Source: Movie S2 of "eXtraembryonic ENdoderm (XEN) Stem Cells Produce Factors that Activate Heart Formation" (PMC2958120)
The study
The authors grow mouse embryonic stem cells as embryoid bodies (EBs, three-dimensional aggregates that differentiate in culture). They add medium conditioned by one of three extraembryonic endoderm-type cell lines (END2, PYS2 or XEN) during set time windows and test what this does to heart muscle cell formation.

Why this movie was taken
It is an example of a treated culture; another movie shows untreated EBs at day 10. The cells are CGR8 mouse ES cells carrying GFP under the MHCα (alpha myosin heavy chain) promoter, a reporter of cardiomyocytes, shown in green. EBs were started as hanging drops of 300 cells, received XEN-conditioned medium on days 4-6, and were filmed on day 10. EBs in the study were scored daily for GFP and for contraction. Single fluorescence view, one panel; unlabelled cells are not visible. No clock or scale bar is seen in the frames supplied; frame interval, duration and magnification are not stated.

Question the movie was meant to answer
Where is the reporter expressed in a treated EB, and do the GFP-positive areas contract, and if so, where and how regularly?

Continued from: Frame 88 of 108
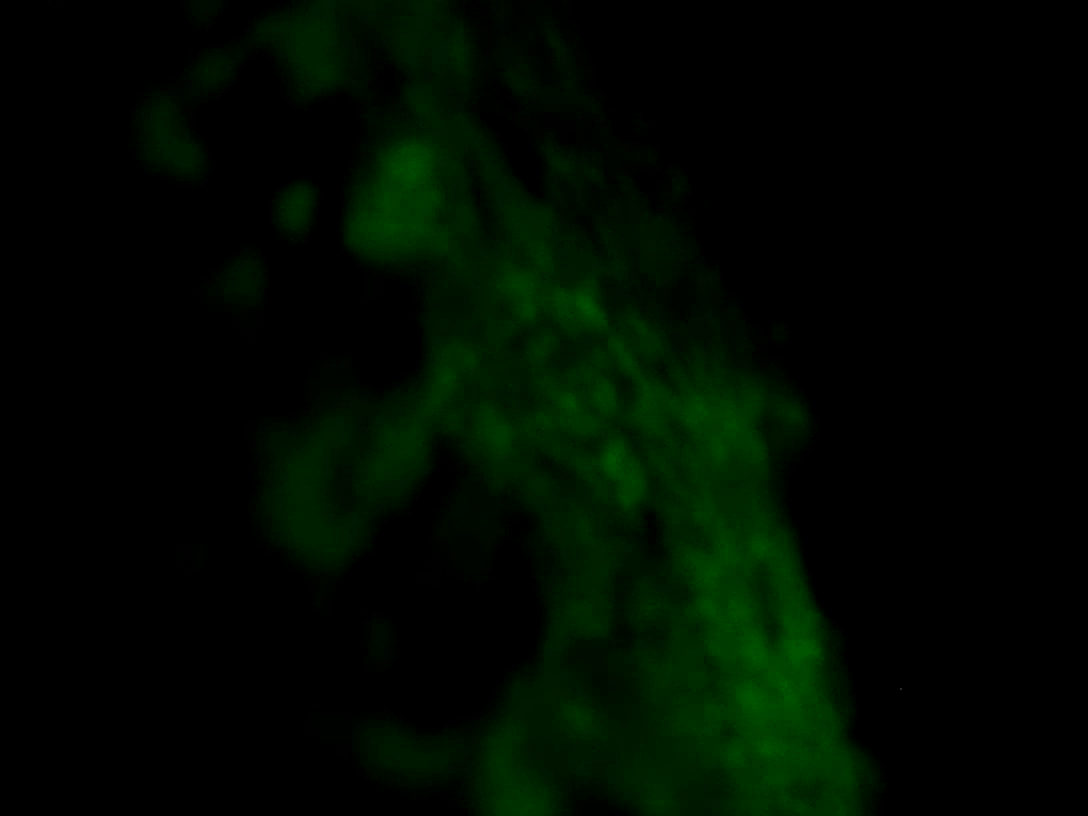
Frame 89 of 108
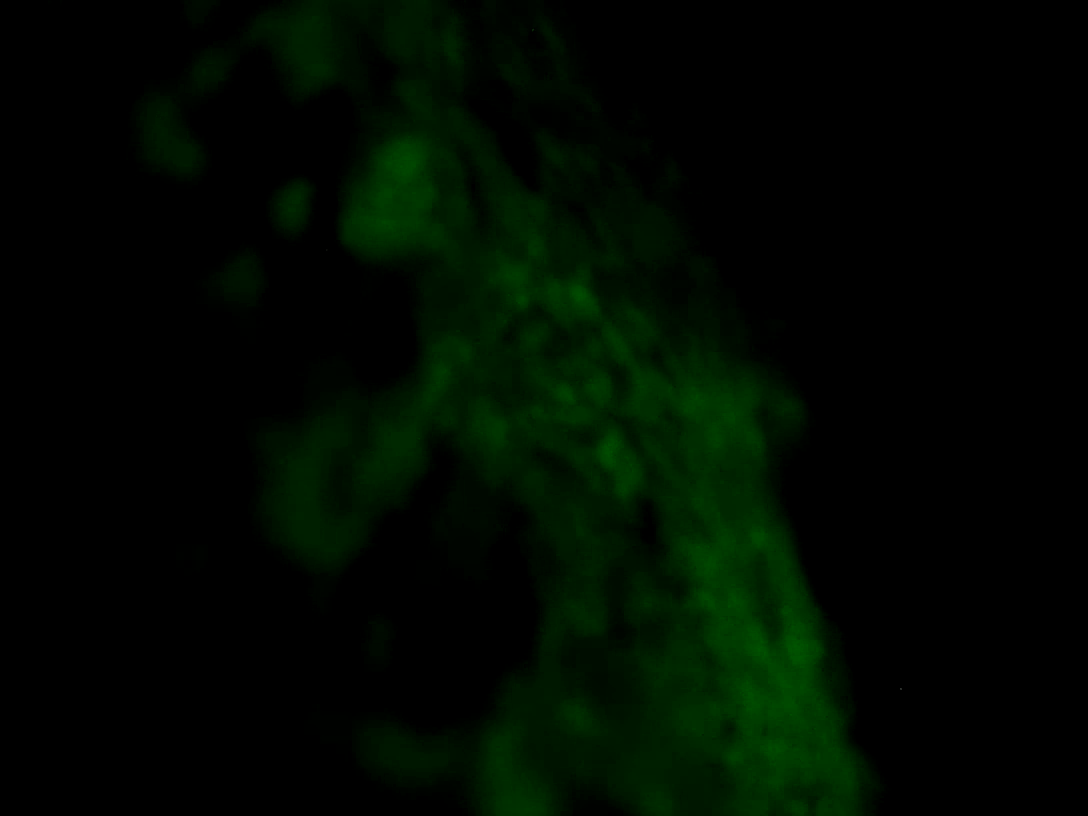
The cardiomyocyte tissue is now in the fast part of its fourth relaxation, and the mesh leads. Mesh cells slide up the tract toward the large bright cluster, and the upper flank goes with them. The cluster moves outward only about half as far, so the gap between it and the mesh is narrowing rather than opening. The flank slit, which was still travelling outward one step ago, has turned and begins to follow the mesh about a third as far, and tissue near the lower end barely shifts.

Displacement therefore again fades down the tract, as in the third beat's second phase: once the late-relaxing mesh stops pulling, the lower tract is probably drawn back to length by elastic recoil as its remaining cross-bridges detach. Mesh cells also regain some definition, perhaps as they return toward focus.

This phase again comes four to five frames after onset, so the timing within each beat is about as repeatable as the interval between beats. The small separate clusters creep outward slightly and the outer lobe stays fixed, still fitting towing and anchorage.

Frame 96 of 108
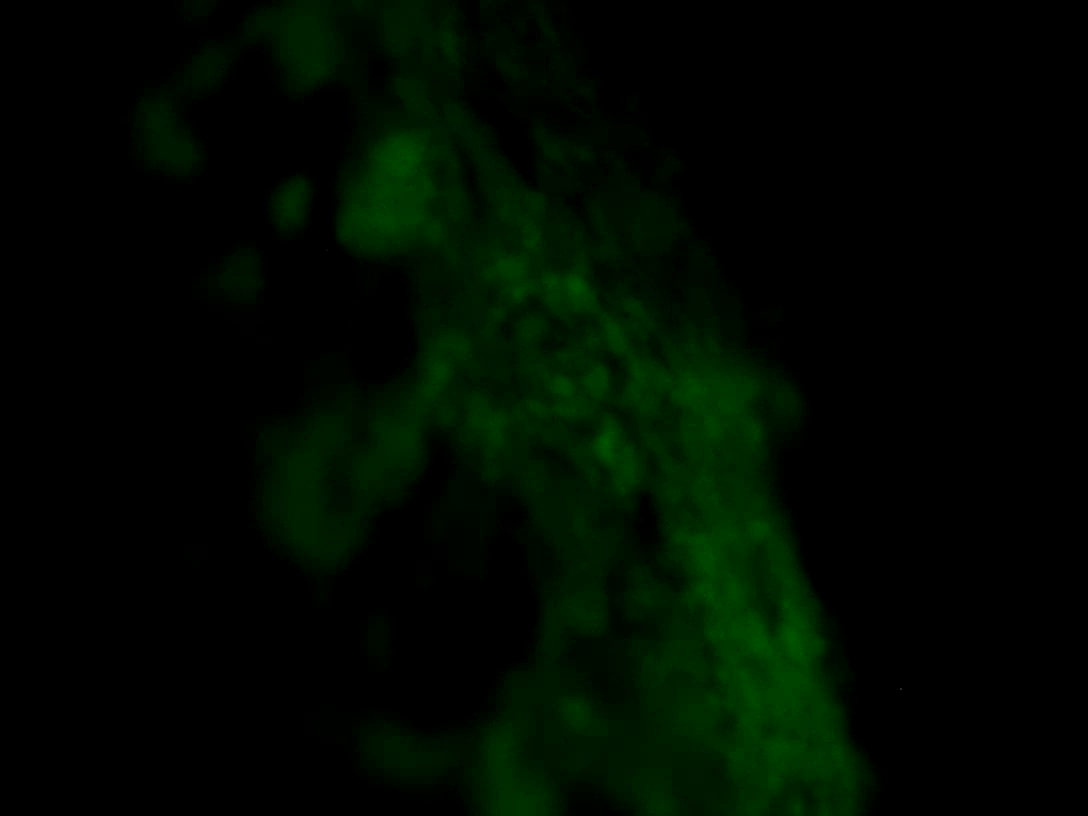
The cardiomyocyte tissue finishes its fourth relaxation and enters diastole again. Mesh cells and the upper flank creep a little further up the tract, the flank slit now travels with them by a similar amount, and the large bright cluster edges outward, nearly all within the first two frames. The tissue then holds its spacing through frame 96. Shortening and return therefore again take about six frames of a cycle of about 26. The brief final creep is probably passive recoil against viscous drag, with few cross-bridges still attached and calcium near rest, which MHCα-GFP cannot show.

The mesh regains its resting arrangement after each beat, so repeated contraction has not visibly remodelled the tissue. The small separate clusters quieten along with the tract, again fitting towing.

If the rhythm stays steady, the next onset would fall near frame 111, after the movie ends, so a beat before then would be early.

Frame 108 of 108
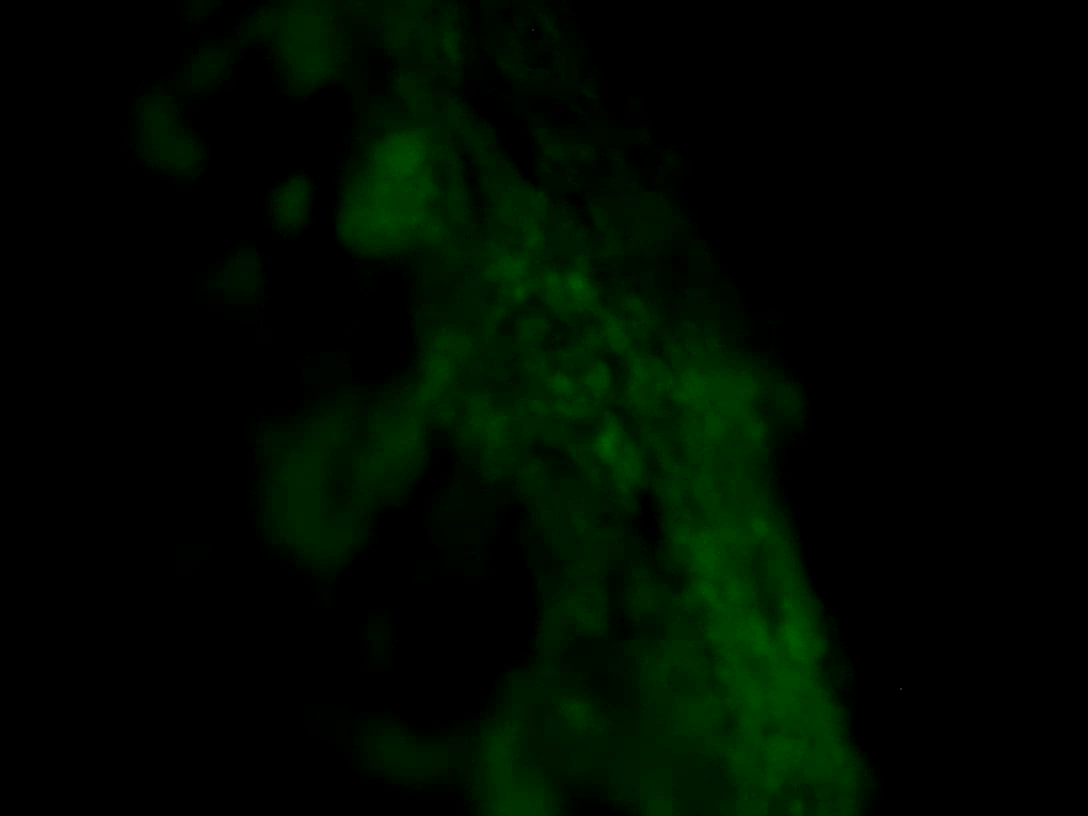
The cardiomyocyte tissue stays in diastole to the end of the movie. The mesh, flank slit, large bright cluster and ring-like lobe hold their spacing through frame 108, and the small separate clusters stay quiet too. About 23 frames have passed since the fourth onset, so no early beat broke the rhythm. The fifth beat, expected near frame 111, falls outside the record.

The MHCα-GFP cells in this treated embryoid body therefore include a working, coupled contractile region, centred in the flank around the slit and the lower mesh. It beat four times at intervals of about 26 frames and rested for most of each cycle, probably while pacemaker-like cells depolarised slowly toward threshold. Not every reporter-positive area visibly shortened by itself. The outer lobe and small clusters may be non-beating, too weak to deform, or held by their surroundings. The small cluster nearest the large one became about 6% shorter and slightly wider in every beat, which could be compression while towed or weak contraction of its own.

The movie gives no absolute rate. One untreated embryoid body from the same study also contracts rhythmically in its reporter-positive areas, every four to six frames, so beating itself does not require XEN-conditioned medium. With unknown frame intervals the two rates cannot be compared.

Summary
Cardiomyocytes in this day-10 embryoid body behave as a mechanically linked tissue that beats, recoils and rests. MHCα-GFP marks a connected flank tract, a mesh and several apparently separate clusters. The tissue contracted four times, with onsets near frames 7, 32, 58 and 85. Each time, mesh cells slid down the tract with the large cluster following, while the lower flank was pulled inward and up to meet them. Shortening peaked about two frames after onset. The lower flank reached its full displacement and turned back before the mesh, and most of the return was over about six frames after onset. The tissue rested for the remainder of each cycle and through frame 108, returning each time to nearly its starting arrangement.

From other work on such cells, pacemaker-like depolarisation probably spreads through gap junctions and releases calcium, which lets myosin pull on actin. Calcium clearance and elastic recoil would then restore length. This reporter shows movement and cardiac identity, but not voltage or calcium. Times are in frames because the frame interval is unknown.

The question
The movie answers the question partly. Reporter expression is clear from frame 1: a broad flank tract, a connected mesh, a ring-like lobe and rounded clusters. Active shortening centres on the flank around the slit and the lower mesh, shown by convergence and recoil in frames 6–12, 32–37, 58–63 and 84–89; the large cluster is mostly towed. Intervals of about 25.7, 26.1 and 26.6 frames, with quiet rests between, support a regular rhythm, though from only four beats. Independent contraction of the small clusters and outer lobe is not shown; their small movements fit towing. Beats per minute cannot be calculated. A movie of one untreated embryoid body from the same study also shows rhythmic contraction of reporter-positive areas, every four to six frames, so beating alone is not an effect of XEN-conditioned medium. One example of each, with unknown frame intervals, cannot show whether the medium changed rate, strength or cardiomyocyte number.

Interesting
1. The lower flank leads the mesh: it was further into its movement at the start of the fourth beat and turned back earlier in every beat. It may be activated first, clear calcium or detach cross-bridges earlier, or simply be stretched by the still-shortening mesh. The order is fairly certain, the cause uncertain. Faster imaging of calcium with displacement tracking, then repeating it with myosin inhibited, would separate activation from mechanics.

2. Some reporter-positive clusters show no rhythm of their own. They may be immature, electrically uncoupled, or active but mechanically restrained. Towing is moderately likely, but the small cluster nearest the large one becomes about 6% shorter in every beat, which could be compression or weak active shortening in step with the tract. Calcium imaging, sarcomere and connexin-43 staining, and cutting their links to the tract would test this.

3. The movement pattern repeats closely with nearly constant intervals, suggesting one dominant pacemaker-like site. Confidence is moderate for a shared rhythm but low for a single site, because sampling resolves no origin. The possible lengthening, under one frame across three intervals, is too small to trust. Optical voltage mapping, local ablation and longer recordings would locate the source and test for slowing.

